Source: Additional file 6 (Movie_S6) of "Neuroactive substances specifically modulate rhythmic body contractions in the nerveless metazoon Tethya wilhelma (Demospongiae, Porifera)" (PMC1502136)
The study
The authors keep living specimens of Tethya wilhelma, a marine sponge without nerves or muscles that is already known to contract and expand its body rhythmically, in a 250 ml seawater chamber. They add substances that act as chemical messengers in animals with nervous systems and measure the sponge's projected area by time-lapse imaging.

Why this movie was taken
It tests nitric oxide, released by the donor NOC-12 (final concentration 22.7 µM), injected into the circulating water and not directly at the sponge. One whole sponge is seen as a whitish body on a black background, in greyscale flash photographs without any fluorescent marker. The printed clock runs from 0 to 1473 min, about 3 min per frame, played about 2300 times faster than real time. Scale bar 5 mm. The period of exposure is said to be marked in the movie; whether washout is included is not certain. Slight jumps in perspective come from unintended camera shifts.

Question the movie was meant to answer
Do the size, shape or movements of the sponge, or their timing, differ between the periods with and without the nitric oxide donor?

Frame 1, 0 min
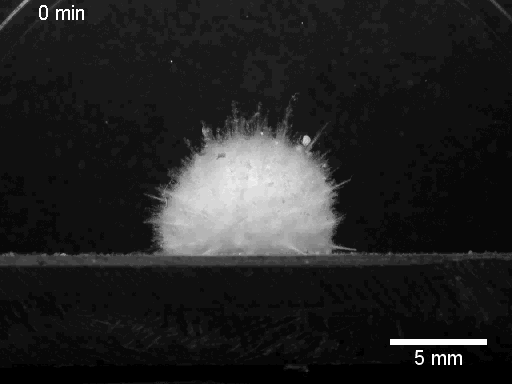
The animal is a single *Tethya wilhelma*, a globular demosponge that moves without neurons or muscle. Its body is largely a plumbing system: water enters through small pores in the cortex, is driven through chambers of flagellated choanocytes, and leaves through an osculum. Bundles of siliceous spicules radiate from the centre and stiffen the body. Work on this species points to the flat pinacocytes lining the surface and canals as the likely contractile cells. When they shorten, the canals narrow, water is expelled and the whole body shrinks; re-expansion is slower as the canals refill.

The experiment asks whether nitric oxide, a diffusible messenger that in many animals acts through guanylate cyclase and cGMP, alters this rhythm. NOC-12 releases it gradually, so exposure should build up rather than arrive as a pulse.

Now the sponge sits attached to its substrate as a full, rounded dome about 9 mm wide and 6 mm high, with fine projections and a few longer filaments, probably body extensions, some reaching the substrate. A small knob on a stalk near the top may be a bud. The full outline suggests a relaxed, water-filled body, but one frame cannot fix the phase, and no exposure mark is shown. This is the size baseline.

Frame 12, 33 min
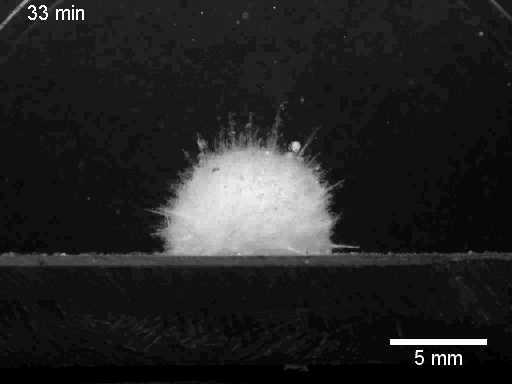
The sponge is contracting, which supports the earlier reading of the first frame as an expanded, water-filled state. Its projected area falls by about 15%, and the body gets lower and narrower. Shrinkage comes in two stages: a first drop between about 12 and 21 min, when the flank on the dark-mark side draws in by about 0.25 mm, then near-standstill until 30 min, when the loss resumes and the knob-side flank also begins to move in. The substrate stays fixed, so the animal itself has moved.

The bud-like knob and a surface mark move with the cortex, while the apical projections stand out further as the surface sinks. Pinacocytes are probably shortening and narrowing the canals, forcing water out. One flank starting before the other would suit contraction spreading from cell to cell, but no travelling front can be traced, and some of the sideways shift may be tilt.

No exposure mark has appeared, so this may be part of the spontaneous rhythm and cannot be attributed to nitric oxide.

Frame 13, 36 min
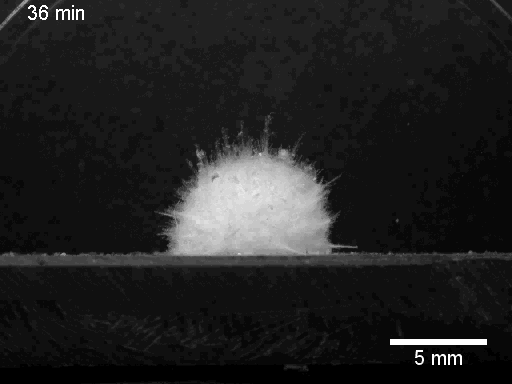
The sponge's contraction accelerates sharply. In these 3 min it loses about 12% of its projected area, roughly four times the loss of the step before, and stands about a quarter below its starting size. Both flanks now move in.

The upper cortex is itself shortening. The bud-like knob and the dark surface mark on the opposite shoulder come closer, from about 4.4 to 3.8 mm, and the apical projections between them crowd together. Their sideways shift grows toward the knob side, while a filament on the opposite flank moves inward. This fits tissue converging from both sides better than the whole body tilting, although some rotation could contribute. The base hardly moves on the knob side, probably because attachment restrains it.

Pinacocyte shortening over a wide area, with water leaving as the canals narrow, would produce this pattern. There is still no exposure mark, so I would not assign it to nitric oxide.

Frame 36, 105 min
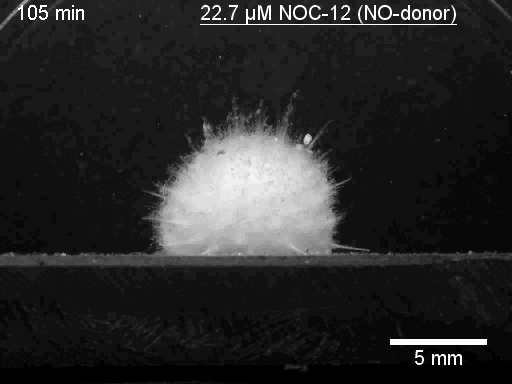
The sponge has completed a contraction and re-expanded before any marked exposure, so this cycle is best read as spontaneous. After 36 min it keeps shrinking to a minimum at about 42 min, when its projected area is some 36% below the starting value, and by 48 min it is already refilling. Most recovery comes by 72 min and it is complete by about 84 min; by 105 min the body is as full as at the start or slightly fuller. Pinacocytes are probably relaxing, letting the canals reopen and refill, perhaps helped by choanocyte pumping and the recoil of the spicule skeleton.

Around the minimum the dark mark and bud-like knob shift together toward the knob side by about 1 mm while the outline hardly follows, so rotation or twisting contributes more than I suggested. The knob's brighter, clearer look may be this reorientation, not growth.

The NOC-12 label, absent at 102 min, is present at 105 min. Nitric oxide thus meets an expanded sponge, and no response can be judged yet.

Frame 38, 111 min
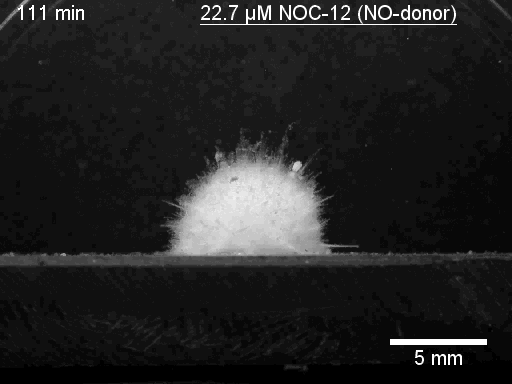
The sponge is contracting again as soon as the NOC-12 mark appears, and much faster than in the cycle before it. Over a third of its projected area is lost in 6 min, 12% by 108 min and 28% in the next 3 min, against at most 12% per 3 min earlier. The depth is not new: its size now matches its smallest size near 42 min, before exposure. What differs is the abrupt start, without the earlier slow phase.

The bud-like knob and dark mark converge from about 4.5 to 3.3 mm and both flanks move inward within the same steps, with less sideways shift than before. Pinacocytes are probably shortening almost together around the body, as a diffusible messenger arriving from all sides might cause; the attached base lags.

In vertebrate smooth muscle nitric oxide usually relaxes, but in the freshwater sponge *Ephydatia muelleri* it is thought to be released by sensory cells and to help initiate contraction (PMC9287330), so a contraction is a plausible response. A coincident spontaneous contraction, or disturbance from the injection, remains possible.

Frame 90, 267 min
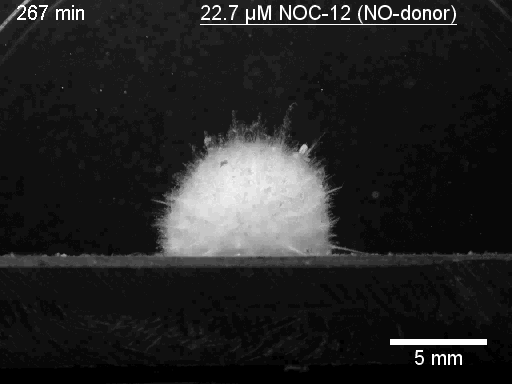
The sponge re-expands from the contraction that began with the NOC-12 mark, but in stages and much more slowly than before exposure. It stays near its smallest size until about 123 min, the deepest point being about 39% below its size at 105 min. It then refills quickly to about three quarters of that size by 141 min, stalls there for nearly an hour, and only after about 200 min creeps on to just under 90% at 267 min. The earlier recovery took about 40 min. The bud-like knob and dark mark reach 4.2 mm apart, still short of 4.5 mm.

Pinacocytes are probably relaxing while canals refill, but some tone seems to linger. Since the previous contraction was almost as deep and recovered promptly, depth alone does not explain the delay. NOC-12 decays over hours, so continuing nitric oxide could sustain the tone; weaker choanocyte pumping could also slow refilling.

No second contraction occurs. That pause, longer than the gap between the first two contractions, suggests a slowed rhythm. Resumed recovery argues against gross lasting damage.

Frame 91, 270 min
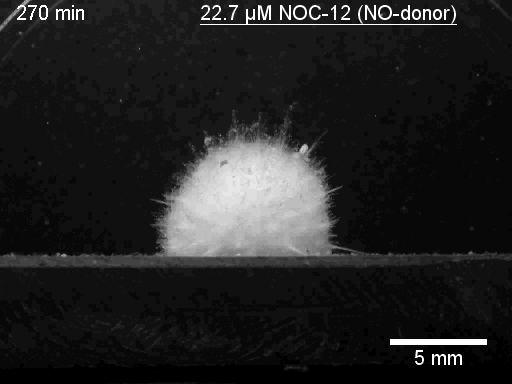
The sponge holds its partly re-expanded state with no measurable change over these 3 min. The body outline stays at about 5.9 by 8.6 mm, the bud-like knob and dark mark remain about 4.2 mm apart, and the basal filament still reaches the substrate in the same place. A contraction step like those at 33 or 111 min would be obvious, so the pinacocytes are not shortening together here.

This stillness does not show that recovery has stopped. At the rate seen since 138 min, the two landmarks would separate by only about 0.01 mm in 3 min, too little to resolve. The canals could therefore still be refilling slowly, or the sponge could have settled into a balance between remaining contractile tone and refilling. Either fits the prolonged pause under the NOC-12 label, but this interval adds no separate evidence that nitric oxide causes it.

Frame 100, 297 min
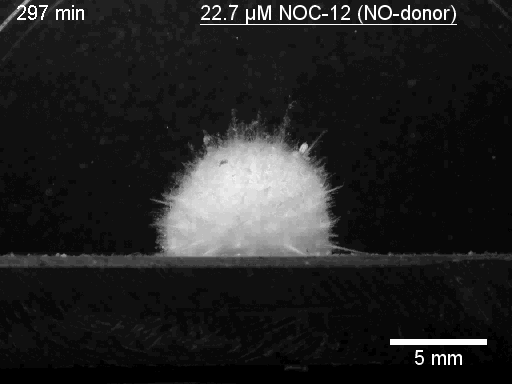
The sponge has nearly levelled off short of its pre-exposure size and still does not contract. The bud-like knob and dark mark stay about 4.2 mm apart over these 27 min, whereas the average rate since 138 min would have separated them by a little over 0.1 mm, enough to detect. The upper cortex and its projections rise by at most about 0.05 mm, so any remaining refilling is very slow. This favours the second option in the last note: the canals are probably near a balance between refilling and residual pinacocyte tone, though the recovery may simply be tapering off.

No contraction has been evident for about three hours, against little more than an hour between the first two. The longer pause strengthens the case for a slowed rhythm under the NOC-12 label, but with one baseline interval, the deep contraction itself could also have lengthened recovery, without continuing nitric oxide action.

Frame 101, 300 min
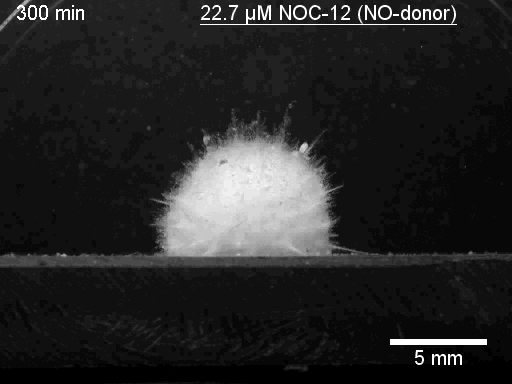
The sponge stays in its partly re-expanded plateau, with no contraction step in these 3 min. The bud-like knob and dark mark remain about 4.2 mm apart, and the apex and both flanks keep their positions, so neither shortening nor further refilling can be measured. The fine pits on the cortex look crisper, but this is probably image compression refreshing and not pores opening, because the surrounding tissue has not moved.

The pinacocytes are probably still holding residual tone against canal refilling, as suggested at 297 min. So short an interval only excludes the start of a fast contraction like the one at 111 min; a slow onset like the one before 18 min could go undetected. The pause under the NOC-12 label simply continues, and its link to nitric oxide is no stronger than before.

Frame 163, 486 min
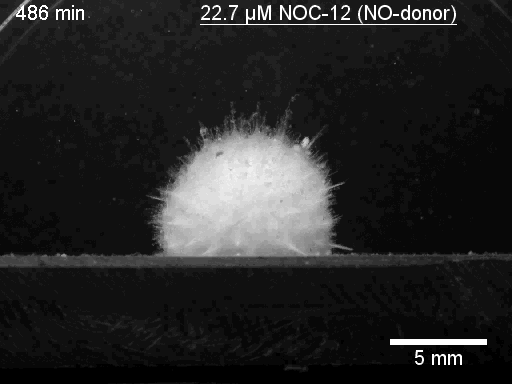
The sponge leaves its plateau with an abrupt contraction and then expands to nearly its pre-exposure size. By 363 min it is still filling slightly. Between 372 and 381 min it loses about a fifth of its projected area, its upper cortex sinks about 0.7 mm, both flanks move in almost together, and the bud-like knob and dark mark come from about 4.3 to 3.9 mm apart. It refills most of this by about 402 min, sags slightly until about 423 min, and is full by 456 to 486 min, with the landmarks about 4.5 mm apart. The pinacocytes can thus still shorten quickly and in concert, though less deeply than in the two earlier contractions.

Roughly 265 min separate this contraction from the one just after the mark, against a little over an hour before exposure, which strengthens the case for a slowed rhythm. My balance at 297 min was only temporary: the remaining pinacocyte tone could be released, perhaps as NOC-12 runs down or the cells adapt.

Meanwhile the basal filament shortens by about 1 mm and its tip lifts off the substrate. It is probably a body extension retracting after losing its hold, with no clear link to nitric oxide.

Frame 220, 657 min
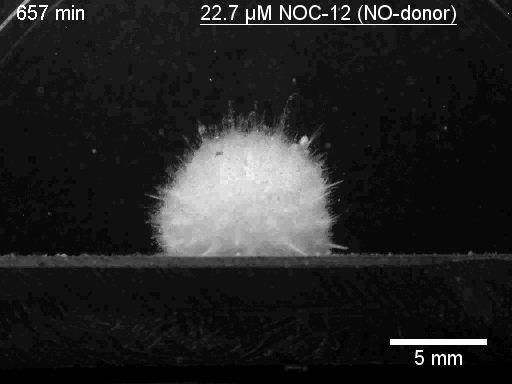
The sponge completes another contraction and re-expansion under the NOC-12 label. It shrinks only slightly by 516 min, but by 543 min its height has fallen by about 0.7 mm and its width from about 9.0 to 8.2 mm, a loss of roughly a fifth in projected area. The bud-like knob and dark mark converge from 4.5 to 4.2 mm, so the upper cortex itself shortens, probably through pinacocyte contraction that narrows the canals. The two flanks act in sequence: the dark-mark side is drawn in most near 535 min, with the upper body leaning toward the knob side, while the knob side is drawn in most near 550 min, when the first flank is already refilling. Contraction may have crossed the body, although lean contributes.

Size is essentially restored by 600 min and holds to 657 min. This refilling takes about an hour or less, so the sluggish recovery after 111 min was temporary. About 160 min separate this contraction from the previous one, against roughly 265 min before. The rhythm may therefore be recovering, perhaps as NOC-12 decays or the cells adapt.

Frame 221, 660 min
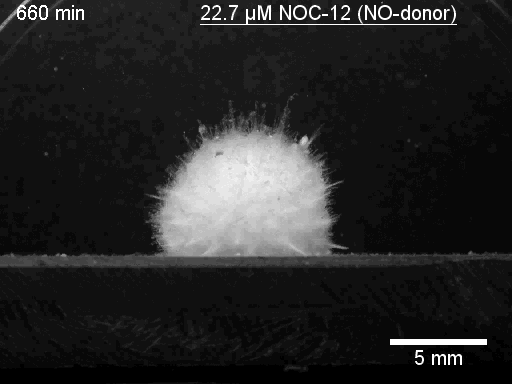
The sponge stays expanded, with no measurable contraction or further filling in these 3 min. The bud-like knob and dark mark remain about 4.4 to 4.5 mm apart, and the apex, flanks and basal extensions keep their positions. The pinacocytes are therefore probably still relaxed and the canals full, though the slow onset of a contraction could be too small to see. The cortex looks slightly brighter and crisper without any shift of tissue, so this is more likely flash or compression than pores opening.

Nearly two hours have now passed since the contraction seen at 543 min. That already exceeds the single early interval of little more than an hour, but I leaned on that comparison too heavily: if nitric oxide or the injection triggered the contraction at 111 min, it cut that interval short, and the sponge's undisturbed rhythm remains unknown. The slowing is thus less certain than I suggested.

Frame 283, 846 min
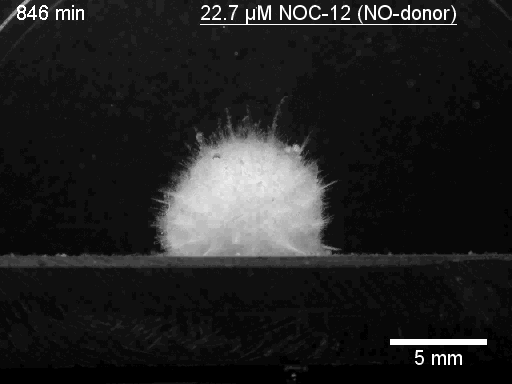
The sponge keeps its body expanded for more than two and a half hours, then contracts after 816 min. Until then the bud-like knob and dark mark stay about 4.5 mm apart, so the pinacocytes are probably relaxed and the canals full. By 846 min the landmarks are about 4.1 mm apart, with height down from about 6.4 to 5.9 mm and width from 9.0 to 8.3 mm, a loss of roughly 15% in projected area. This frame alone cannot tell whether the sponge is still shrinking or already refilling.

The knob-side cortex moves most, and the upper body shifts away from the knob, opposite to the lean at 543 min. Contraction therefore has no fixed direction, perhaps because its starting site or local strength varies.

About 300 min separate the contractions seen at 543 and 846 min, so my suggestion at 657 min of a recovering rhythm is not supported. Spacing looks irregular, though small contractions may be missed. NOC-12 decays over hours, so residual nitric oxide remains possible.

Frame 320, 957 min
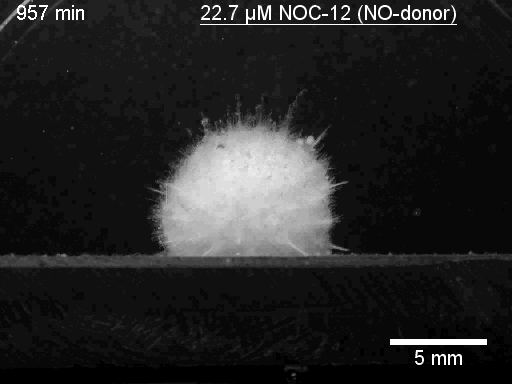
The sponge finishes this contraction and then refills, which settles the question left at 846 min: it was still shrinking then. It is smallest near 858 to 861 min, about a fifth below its 816 min area. The knob-side flank is drawn in most near 852 min, while the dark-mark flank is drawn in most near 867 min, as the upper body swings back toward the knob. The knob side had moved most at 846 min, so pinacocytes on the two sides probably shorten in sequence. This fits contraction spreading through the cortex, but body tilt contributes and no front can be traced.

Recovery is fastest from 864 to 882 min and complete by about 921 min, with the landmarks back from about 4.1 to 4.6 mm apart. The sponge then stays near 9 mm wide to 957 min. Refilling takes about an hour, somewhat longer than the roughly 40 min before exposure but far quicker than after 111 min. The canals can thus reopen fully, whether through choanocyte pumping or skeletal recoil, and a weak effect of nitric oxide on relaxation is still possible.

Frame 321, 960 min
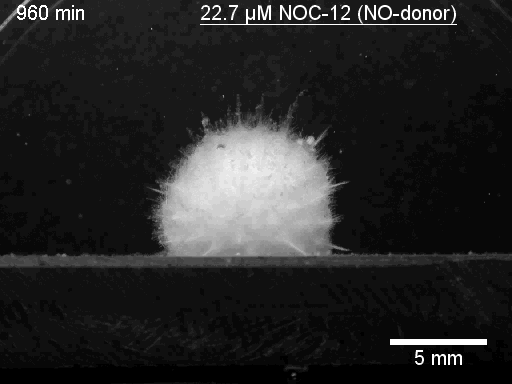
The sponge stays expanded, with no measurable contraction or further filling in these 3 min. The bud-like knob and dark mark remain about 4.6 mm apart, and the apex, both flanks and the basal extensions keep their positions, so the pinacocytes are probably still relaxed and the canals full. The pits and projections look crisper without any tissue moving, which points to image compression refreshing rather than pores opening.

The sponge has now held this size for about 40 min since refilling ended. That is short beside the expanded phase of more than two and a half hours before the last contraction, so it says nothing new about the rhythm or nitric oxide.

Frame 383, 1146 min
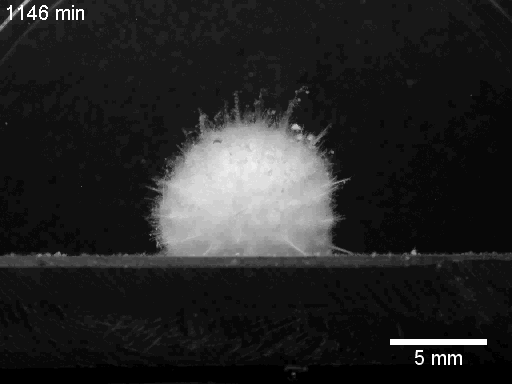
The sponge stays expanded almost to the end of exposure, then makes a small, one-sided contraction as the water is exchanged. Until 1086 min the cortex shows only a slight sag and lean. At 1092 min, with the NOC-12 label still present, particles sweep past and a clump settles near the knob; the label is gone at 1095 min. Between 1089 and 1101 min the knob-side flank draws in by about 0.6 mm while the dark-mark flank does not, and projected area falls by about 8%. Size is regained by about 1119 min and overshoots to nearly 10% above its earlier value by 1146 min, with the landmarks about 4.8 mm apart.

Pinacocytes on one side probably shorten locally, then the whole cortex relaxes further as canals fill. Moving water or particles touching that flank could trigger the contraction, as could the drop in nitric oxide. It is far weaker than the response at 111 min, but it shows that handling may set off contraction, so disturbance stays a possible contributor to that one. The fuller size could reflect fresh water, loss of nitric oxide or normal variation.

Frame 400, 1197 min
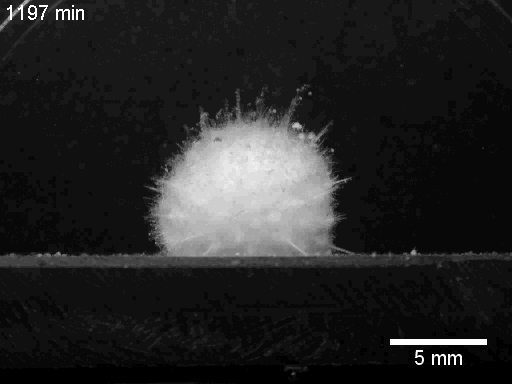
The sponge has almost stopped filling and stays in its most expanded state so far. Over these 51 min its projected area grows by only about 2%, the bud-like knob and dark mark stay about 4.8 mm apart and the upper cortex rises by about 0.1 mm, close to the limit of measurement, while the flanks barely move. The filling seen by 1146 min has therefore tapered off without reversing. Pinacocytes are probably relaxed and the canals full, with the spicule skeleton and attached base limiting further expansion.

About 335 min have passed since the minimum of the last whole-body contraction near 860 min, longer than any earlier interval in this movie, with only the weak one-sided contraction near 1100 min between. About 100 min without the NOC-12 label have thus not yet brought another whole-body contraction. A lasting nitric oxide effect or a naturally long cycle could explain this, and the exchange may have reset the cycle. NOC-12 was probably largely spent before the exchange, so an abrupt change on its removal need not be expected.

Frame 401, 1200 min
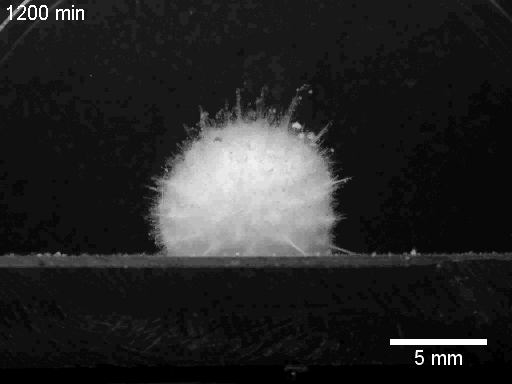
The sponge stays in its most expanded state, with no measurable contraction or further filling in these 3 min. The bud-like knob and dark mark remain about 4.8 mm apart, and the apex, flanks, apical projections and basal extensions hold their positions. The pinacocytes are therefore probably still relaxed around full canals. Slight changes in cortical texture occur without tissue moving, so they are more likely compression than pores opening or closing.

This rules out only a fast contraction step like the one at 111 min. A slow onset would be too small to detect. The pause simply continues, now about 105 min after the NOC-12 label disappeared, and gives no new evidence on whether nitric oxide has a lasting effect or the sponge's natural cycle is long.

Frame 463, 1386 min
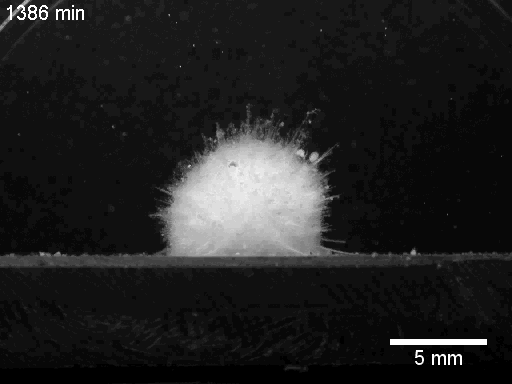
The sponge ends its long expanded phase with two contractions. After little change to 1254 min, the cortex sags slightly by 1263 min. From about 1284 min the dark-mark flank draws in, by about 0.9 mm at 1300 min, while the knob-side flank follows only between 1302 and 1311 min as the upper body swings toward it. The area is lowest near 1306 min, about a fifth below its 1230 min value, so pinacocytes probably shorten on one side first and then on the other. The body is full again by about 1347 min.

A second, steeper contraction starts at about 1356 min and takes away 30% of the area by 1375 min, again with the dark-mark flank ahead of the knob side. At 1386 min the sponge is already refilling, still about a quarter below its 1200 min area, with the landmarks about 4.2 mm apart.

About 445 min separate the whole-body contractions near 860 and 1306 min, but only about 70 min the last two, close to the early spacing. This fits delayed recovery from nitric oxide, though one interval is weak evidence, and the milder first event could be an incomplete contraction that left the sponge ready to contract again.

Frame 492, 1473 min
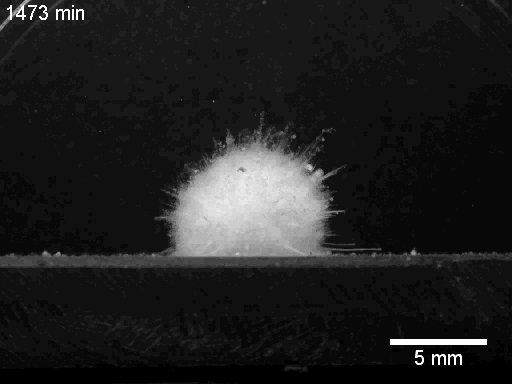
The sponge finishes refilling and then ends the movie in another contraction. The refilling already under way at 1386 min brings it to about 90% of full size by 1401 min and full by about 1422 min, roughly 45 min after the minimum near 1375 min. It is still full at 1452 min, begins to shrink by 1455 min and shrinks fastest between 1458 and 1461 min. The minimum comes near 1470 min, about a third below the 1428 min area; at 1473 min the body and the dark-mark flank are slightly larger, so refilling may just be starting. The landmarks have converged from about 4.75 to 4.05 mm, and the dark-mark flank moves in far more than the knob side, so pinacocyte shortening or body tilt is again uneven.

This contraction, like the one before exposure, approaches the depth of the one at 111 min without NOC-12, so depth does not identify a nitric oxide response; the speed at 111 min remains unmatched. An interval of about 95 min after one of 70 min strengthens the case for a faster rhythm after the exchange. Early contraction, a slowed, irregular rhythm, then delayed recovery would fit nitric oxide action, but one animal with a short baseline cannot exclude handling or natural variation.

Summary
*Tethya wilhelma* is a water-filled canal system in a cortex stiffened by spicules. Its pinacocytes, especially those lining the canals, are regarded as the main contractile cells (PMC4237394); they probably shorten to narrow the canals and expel water, and relaxation lets the canals refill. The sponge completed one contraction before exposure, smallest near 42 min at about 36% below its starting area, and had re-expanded by 84 min. The NOC-12 label appeared at 105 min. By 111 min the sponge had lost over a third of its projected area, and it was smallest near 117 min. It recovered in stages, stalling from about 141 to 198 min, and reached just under 90% at 267 min. Further contractions were smallest near 381, 543 and 860 min, each about a fifth in area and each followed by refilling. A small, knob-side contraction, about 8%, accompanied the water exchange at 1092 to 1101 min, when the label disappeared. The sponge then expanded to its fullest state (about 1200 to 1250 min), contracted near 1306, 1375 and 1470 min, and may just have begun refilling at the end.

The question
The movie answers partly. Under NOC-12, contraction minima lay about 265, 160 and 320 min apart, against about 75 min from the baseline contraction to the one at exposure onset, and 70 and 95 min late after removal. Untreated baselines of two other specimens in the study's companion movies have fairly regular gaps of about 90 to 115 min, so the long gaps here look unusual. Contractions under NOC-12 after the first were also shallower than the baseline one. The response at 111 min was no deeper than the baseline contraction to speak of (39% against 36%), but more than twice as fast at its steepest, and its recovery was slow and interrupted. Later full expansion shows no lasting loss of size. Early triggering followed by a slower, irregular rhythm fits nitric oxide action, and nitric oxide is thought to help initiate contraction in another sponge (PMC9287330). Handling is not excluded: a small contraction accompanied this sponge's water exchange, and in a companion movie one followed the exchange after adrenaline, although injecting adrenaline or nicotine caused no such immediate contraction. One animal, a baseline with one complete contraction and no donor-free injection cannot establish causation.

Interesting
1. The two flanks often contract in sequence. The dark-mark side led by roughly 10 to 15 min near 543, 1306 and 1375 min, the knob side led near 860 min, and at 111 and 381 min both moved almost together. Starting sites may shift, with signals spreading slowly through the pinacocytes, while the fast contractions could be triggered everywhere at once. I am fairly sure of the asymmetry, unsure of the cause, because tilt contributes. Marking the cortex and filming from several sides at shorter intervals would test this.

2. Basal filaments change length: one shortened and lifted between 300 and 486 min, and after 1146 min a filament lengthened gradually, with a second growing above it, so that by 1473 min it reached roughly 1.5 mm farther out than at 960 min, although the body was contracted. Extensions probably retract and regrow, perhaps for anchoring. Close-up tracking with actin inhibitors could test this.

3. The contraction at the water exchange stayed on the knob side, where a clump of particles had just settled nearby. Local contact or flow may make pinacocytes shorten without recruiting the whole body; confidence is low, because loss of nitric oxide coincided. Exchanging clean water, or adding particles without exchange, would tell.

